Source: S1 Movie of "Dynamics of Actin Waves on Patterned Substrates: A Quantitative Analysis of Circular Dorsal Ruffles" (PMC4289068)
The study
The authors film circular dorsal ruffles (CDRs), actin-based, often ring-like structures that rise from the upper surface of cells, in mouse fibroblasts. They compare cells of natural, irregular shape with cells forced into disks by microcontact printing, and relate CDR behaviour to models of actin waves.

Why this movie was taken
It belongs to a set of four movies of naturally shaped cells in which the region between nucleus and cell edge differs in size; this one has the smallest region. The cells appear to be NIH 3T3 X2, a modified line in which more cells form CDRs than in standard 3T3, in serum-containing medium without added PDGF (line and medium inferred from the text). Single-panel phase contrast, no fluorescent marker; the authors report that dark lines of CDRs in phase contrast coincide with high actin. The printed clock runs from 0.0 to 33.6 min, about 6 s per distinct frame (inferred). Scale bar 25 µm.

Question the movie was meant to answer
Do CDRs form on a cell with little room between nucleus and edge, and if so where, when, and how do their shape and size change?

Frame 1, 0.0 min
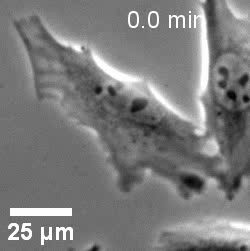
This mouse fibroblast is a thin, adherent cell whose cortical actin can organise into waves on its upper (dorsal) surface. In fibroblasts generally, a circular dorsal ruffle forms where Rac and PI3-kinase signalling drives Arp2/3-branched actin assembly, lifting the membrane into a wall that travels, widens and then often contracts, sometimes with macropinocytosis. In other work, these fronts usually reverse as they approach the nucleus or the cell edge (PMC5481797), so those two bound the space a wave can use. The movie asks whether this cell, with little room between the two, can still support one.

At the start, the cell is stretched between a tapered end and a contact with its neighbour. Dense bodies, probably nucleoli, place the nucleus close to the upper margin, which curves inward in smooth arcs and is probably held under contractile tension between adhesions. The most open cytoplasm lies on the opposite side, toward the irregular lower margin. There, dense folded protrusions suggest active peripheral ruffling, while faint cross-bands mark the lamella at the tapered end.

No closed dorsal ring is present. A short dark streak beside the nucleus could be an actin-rich ruffle, but a thick fold or organelles would look similar in phase contrast; only its movement will tell.

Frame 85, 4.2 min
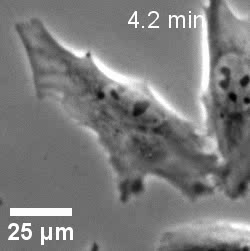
The cell does support a dorsal ruffle, and it runs through a complete cycle in about three and a half minutes. It arises in the open cytoplasm between nucleus and lower margin, where faint marks at 0.7 min spread into a patchy ring about 9 µm across by 1.0 min and 13 µm by 1.4 min. This suggests local actin assembly beginning in patches that join as the wave spreads.

By 2.1 min the ruffle is a dense, closed oval about 14 µm long, so fast early spreading has almost stopped; its strong halo indicates a tall, thick structure. The densest folds then gather toward the centre by 2.8 min and fade, while a faint outline about 15 µm long stays in place. The folds therefore collapse inward without the whole footprint shrinking, and actin probably disassembles across it. A granular patch with small bright specks remains at 4.2 min; these may be macropinosomes, but phase contrast cannot confirm uptake. Limited space may have stopped the spread, though early exhaustion of the signal would look similar.

The dense ruffle at the lower margin disperses before the ring forms, while the other marginal protrusion later condenses. The streak beside the nucleus stays roughly in place, so it is probably not a travelling wave.

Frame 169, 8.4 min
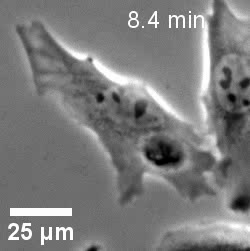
The cell fires a second dorsal ruffle, so its small open region is repeatedly excitable. The remnant of the first ring fades, and the site shows no ring until at least 6.3 min. A broken ring of dense patches about 10 µm across appears at 7.0 min, nearly 6 min after the first reached that size. The quiet gap would fit a refractory period in which actin, its regulators or membrane recover, but two events cannot establish a rhythm.

The new ring overlaps the remnant but starts about 6–7 µm closer to the neighbour contact than the first did. It widens to a closed oval about 15 µm long by 7.7 min, so spreading is fast and brief. By 8.4 min it has stopped widening, and dense folds crowd its interior and lower side, suggesting that the wall is folding inward.

The marginal protrusions lose density as this ring matures, perhaps because the two structures compete for actin or Rac activity, although these ruffles also fluctuate on their own.

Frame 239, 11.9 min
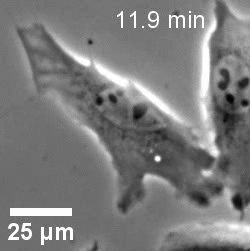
The second dorsal ruffle collapses inward and disassembles, completing a cycle of about four minutes, slightly longer than the first. By 9.0 min its folds have merged into a dense, smaller patch inside an outline that holds its place; by 9.6 min the surrounding halo is weakening, consistent with the tall wall sinking, and the dark material is mostly gone by 10.8 min. Net actin disassembly and loss of membrane folds would both contribute to this fading.

The closing ruffle leaves a bright, round body, visible from about 8.7 min among the folds and growing from about 1.4 to 2.3 µm across by 11.9 min, with a few smaller specks beside it. Its origin inside the collapsing ring and its persistence after the wall disappears make a fluid-filled macropinosome likely, strengthening the earlier suggestion, though no tracer shows uptake.

The lower marginal protrusions regain density as the ring fades, first near the neighbour contact from about 10.2 min, then on the other side. This again fits competition between dorsal and peripheral ruffling for shared actin regulators, but remains only a correlation. No third ring has formed yet.

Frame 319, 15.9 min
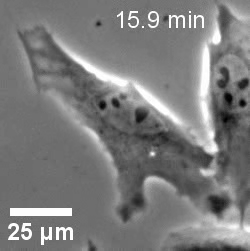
The dorsal surface stays quiet through this interval, with no third ring by 15.9 min, almost 9 min after the second appeared. The earlier spacing of nearly 6 min is therefore not a fixed rhythm: recovery may be necessary, but a new wave probably also needs a sufficient local trigger.

Actin activity instead persists at the lower margin. Near the neighbour, the protrusion spreads outward several micrometres, and its scattered folds gather into one compact, dense ruffle at its tip by 14.6 min. This still fits dorsal-peripheral competition without proving it.

The likely macropinosome moves about 3 µm toward the nucleus and becomes smaller and dimmer, consistent with inward transport and the loss of water and membrane usual in macropinosome maturation (PMC6304743), although a focus change could contribute to the dimming.

At the upper margin, a thin tether and its cusp disappear between 14.6 and 15.9 min, and two arcs merge into one smoother curve. This supports an edge under tension, with an attachment point letting go.

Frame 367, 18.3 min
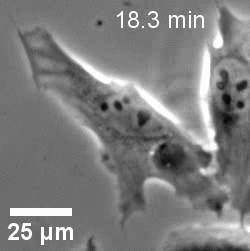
The cell fires a third dorsal ruffle, showing that the long quiet period was a pause in excitability, not its loss. Patches about 8 µm across appear near the neighbour contact at 16.3 min, roughly 9 min after the second ring began, and join into a ring by 16.7 min.

The wave travels as well as spreads. Its front facing the contact hardly moves, while the opposite front advances about 7 µm into open cytoplasm by 17.5 min, reaching the likely macropinosome. The side facing the nucleus also advances, and the side facing the lower margin withdraws 2–3 µm after 17.1 min. The contact region and lower edge may block or turn the wave, as cell edges and the nucleus do elsewhere (PMC5481797), though uneven signalling could also bias it. The densest wall lies toward the lower margin at 17.1–17.5 min, then toward the advancing side, suggesting uneven actin assembly around the ring. By 18.3 min the wall breaks up and dense material fills its interior; a new bright speck there may be another macropinosome.

Both lower protrusions again lose density, one thinning to a spike. This repeat strengthens the case for dorsal-peripheral competition, while a small bulge forms on the margin farther from the neighbour.

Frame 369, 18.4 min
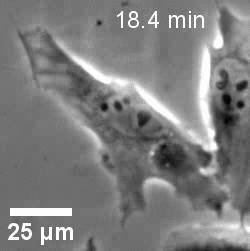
The third dorsal ruffle stays in its late, infolding stage, and only about 6 s pass, too little for a clear step in its cycle. Its outer boundary holds its position against the open cytoplasm and the neighbour contact, so the front that advanced about 7 µm has stalled rather than begun a measurable retreat. Dense folds still fill the interior, but they were densest near 18.0 min, so net actin disassembly or flattening of the folds has probably begun even though the outline holds. The small differences in fold texture are within frame-to-frame variation.

The bright speck inside the ruffle persists in the same place, which makes a real vesicle or trapped pocket of fluid a little more likely, but it is too early to call it a macropinosome. The nucleus, the tensed upper margin and both lower protrusions are essentially unchanged, so the marginal ruffles have not yet begun to recover.

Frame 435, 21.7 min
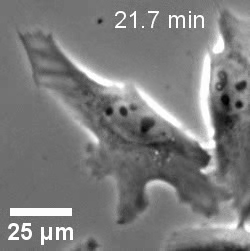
The third dorsal ruffle ends mainly by fading in place. Its dense interior thins by 19.0 min while the outline stays nearly the same size; by 20.0 min little remains, consistent with actin disassembling across the whole structure as the membrane folds flatten. The cycle lasted just under 4 min.

Bright vesicles collect where it stood. The internal speck outlives the ruffle, and several more appear by 21.2 min near the nucleus, making macropinocytosis more likely, though still without a tracer. The older likely macropinosome, which had lain at the ruffle's edge, is next to this cluster and dims as it forms, so not every vesicle came from the third ruffle.

Actin-driven protrusion now dominates the lower margin. The small bulge becomes a folded lobe, then flattens into a thin lamella about 6 µm farther out; the spike broadens, and the neighbour-side protrusion spreads. The bulge was already growing while the ruffle was dense, so any competition is not all-or-none.

The nucleus shifts about 3 µm toward the spreading side, probably as traction and contraction reposition the cell body. No fourth ring has formed.

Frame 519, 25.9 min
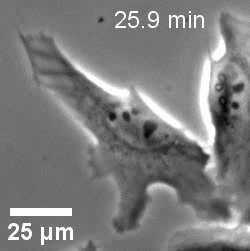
The dorsal surface stays quiet, and no fourth ring has formed almost 10 min after the third began, slightly longer than the previous spacing. The shortest gap between nucleus and lower margin is now about 14 µm, down from about 18 µm at 11.9 min, so reduced room could contribute to the pause; slow recovery or a missing local trigger would look the same.

The vesicles gathered at the third ruffle's site are short-lived. They cluster beside the nucleus until about 22.4 min, dim by 23.8 min and have mostly vanished by 25.9 min, as expected if macropinosomes shrink or fuse, though focus could contribute. A speck at the nuclear edge persists, but it was there before the third ruffle.

Actin activity continues at the lower margin. The middle protrusion builds a dense ruffle along its neighbour-facing side from 22.4 min and lengthens about 3 µm; the neighbour-side one develops a dense tip from about 24.5 min. The thin lamella on the far side stops advancing and pulls back slightly.

The nucleus moves another 2 µm or so toward this active margin, while the upper edge retreats around a sharpening cusp, probably a remaining adhesion resisting contraction.

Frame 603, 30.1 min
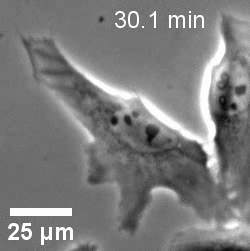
The cell fires a fourth dorsal ruffle, its cleanest complete cycle, so the long pause did not exhaust its excitability. A patchy ring about 10 µm across stands near the neighbour contact at 26.6 min, roughly 10 min after the third began. By 27.3 min it is an almost circular, continuous wall about 15 µm wide, nearly filling the space between nucleus and curved lower margin; these boundaries may set its maximum size.

Closure is lopsided. The open-cytoplasm side retreats about 3 µm by 28.0 min while the contact-facing side holds, and the wall collapses to an off-centre dense spot by 28.7 min. A diffuse patch then fades by 30.1 min, consistent with actin disassembly. No clear new vesicle remains, so closure need not leave a visible macropinosome.

The neighbour-side protrusion loses its dense tip while the ring is active, and the far-side lamella builds a dense fold as it fades, again fitting competition. The middle protrusion only thins slowly throughout, without a matching dip, so the link is not uniform along the margin. The upper cusp flattens and retreats about 4 µm, probably as its adhesion yields.

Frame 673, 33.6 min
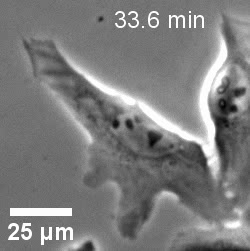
The dorsal surface returns to quiet and no fifth ring is established before the movie ends, 7 min after the fourth appeared. That is shorter than the last two spacings, so it does not mean excitability is lost. A faint loop about 5 µm across appears below the nucleus only in the last few frames; it could be an early ruffle or a vesicle.

Actin activity moves along the lower margin. The far-side lamella's dense fold peaks near 30.7 min, then disperses into a thin, rounded lobe, while the long lower protrusion broadens, gains dense folds and extends about 2 µm, mostly after 32.4 min. The neighbour-side protrusion does not rebuild its dense tip. The lamella's fold faded with no ring present, so marginal ruffles also turn over independently of dorsal ones.

The upper cusp smooths out and the nucleus shifts 1–2 µm toward the lower margin, probably through continued contraction.

Overall, limited space still permitted four rings, all in the cytoplasm between nucleus and lower margin, each lasting about 4 min, at lengthening intervals.

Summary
This fibroblast's dorsal cortex behaves like an excitable actin layer: it can assemble a ruffle, disassemble it and later fire again. Others have described these ruffles as excitable waves (PMC5902610) or as fronts in a bistable actin system (PMC5481797); this movie cannot separate the two. In fibroblasts generally, Rac, PI3-kinase and Arp2/3 drive them; phase contrast shows only the resulting dense walls.

Four ruffles arose in the cytoplasm between nucleus and lower margin, reaching about 10 µm across at roughly 1.2, 7.0, 16.4 and 26.5 min. Patches joined, the wall widened for a minute or slightly more, then the structure disassembled, each cycle lasting about 4 min. In the first two, dense folds gathered inward inside an outline that held; the third mostly faded in place; the fourth's wall clearly contracted. Intervals lengthened from nearly 6 to about 9 and 10 min, and no fifth ring was established by 33.6 min. Bright vesicles, probably macropinosomes, followed the second and third.

Actin also drove ruffling and protrusion along the lower margin, often strongest between dorsal events. Meanwhile the nucleus moved about 15 µm toward that margin and the opposite, tapered end narrowed, so the cell gradually repolarised.

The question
Yes: dorsal ruffles form despite limited room, always between nucleus and lower margin. The second and third each began 6–8 µm closer to the neighbour contact than the one before; the fourth began near the third. They spread quickly from small patches: the first to about 14 µm long (2.0 min), the second to about 16 µm (7.9 min), the fourth to about 16 µm (27.3 min). The third advanced about 7 µm on one side (16.3–17.5 min) while its lower side withdrew 2–3 µm. Ovals or near-circles then infolded, collapsed off-centre or faded.

The movie answers where, when and how clearly for this cell. It answers only partly whether space sets size. The fourth nearly filled its region, and in a roomier cell of the same set a ring reached about 24 by 29 µm. That fits a limit set by nucleus and edge, but it compares only two cells.

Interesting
1. Both lower protrusions lost density during the second and third rings. Recovery was uneven: after the fourth, the neighbour-side tip did not return. They may compete for actin or Rac; alternatively, dorsal ruffles may lead to lamellipodia, which followed them by under two minutes in other fibroblasts (PMC5902610). Confidence is moderate for the pattern and low for the cause, because marginal ruffles also fluctuated alone. Co-imaging actin and a Rac sensor, then triggering Rac locally at the margin, would test this.

2. Similar cycles had different outcomes: the second left a vesicle about 2.3 µm across (11.9 min) with smaller ones, the third several small ones, the fourth none clearly. Wall height or the way it closes may decide whether fluid is trapped. Confidence is moderate; fluorescent dextran with 3D membrane imaging would test it.

3. Firing slowed as the nucleus advanced. The shortest nucleus-to-margin gap shrank from roughly 18 µm (11.9 min) to 14 µm (25.9 min), then changed little. In another cell filmed for this study, small rings kept returning every 4.5–6 min for about 40 min, so slowing is not inherent to repeated firing. Crowding or repolarisation could reduce initiation here. Confidence is low with three intervals; displacing the nucleus, or varying the gap on micropatterns, would separate these.

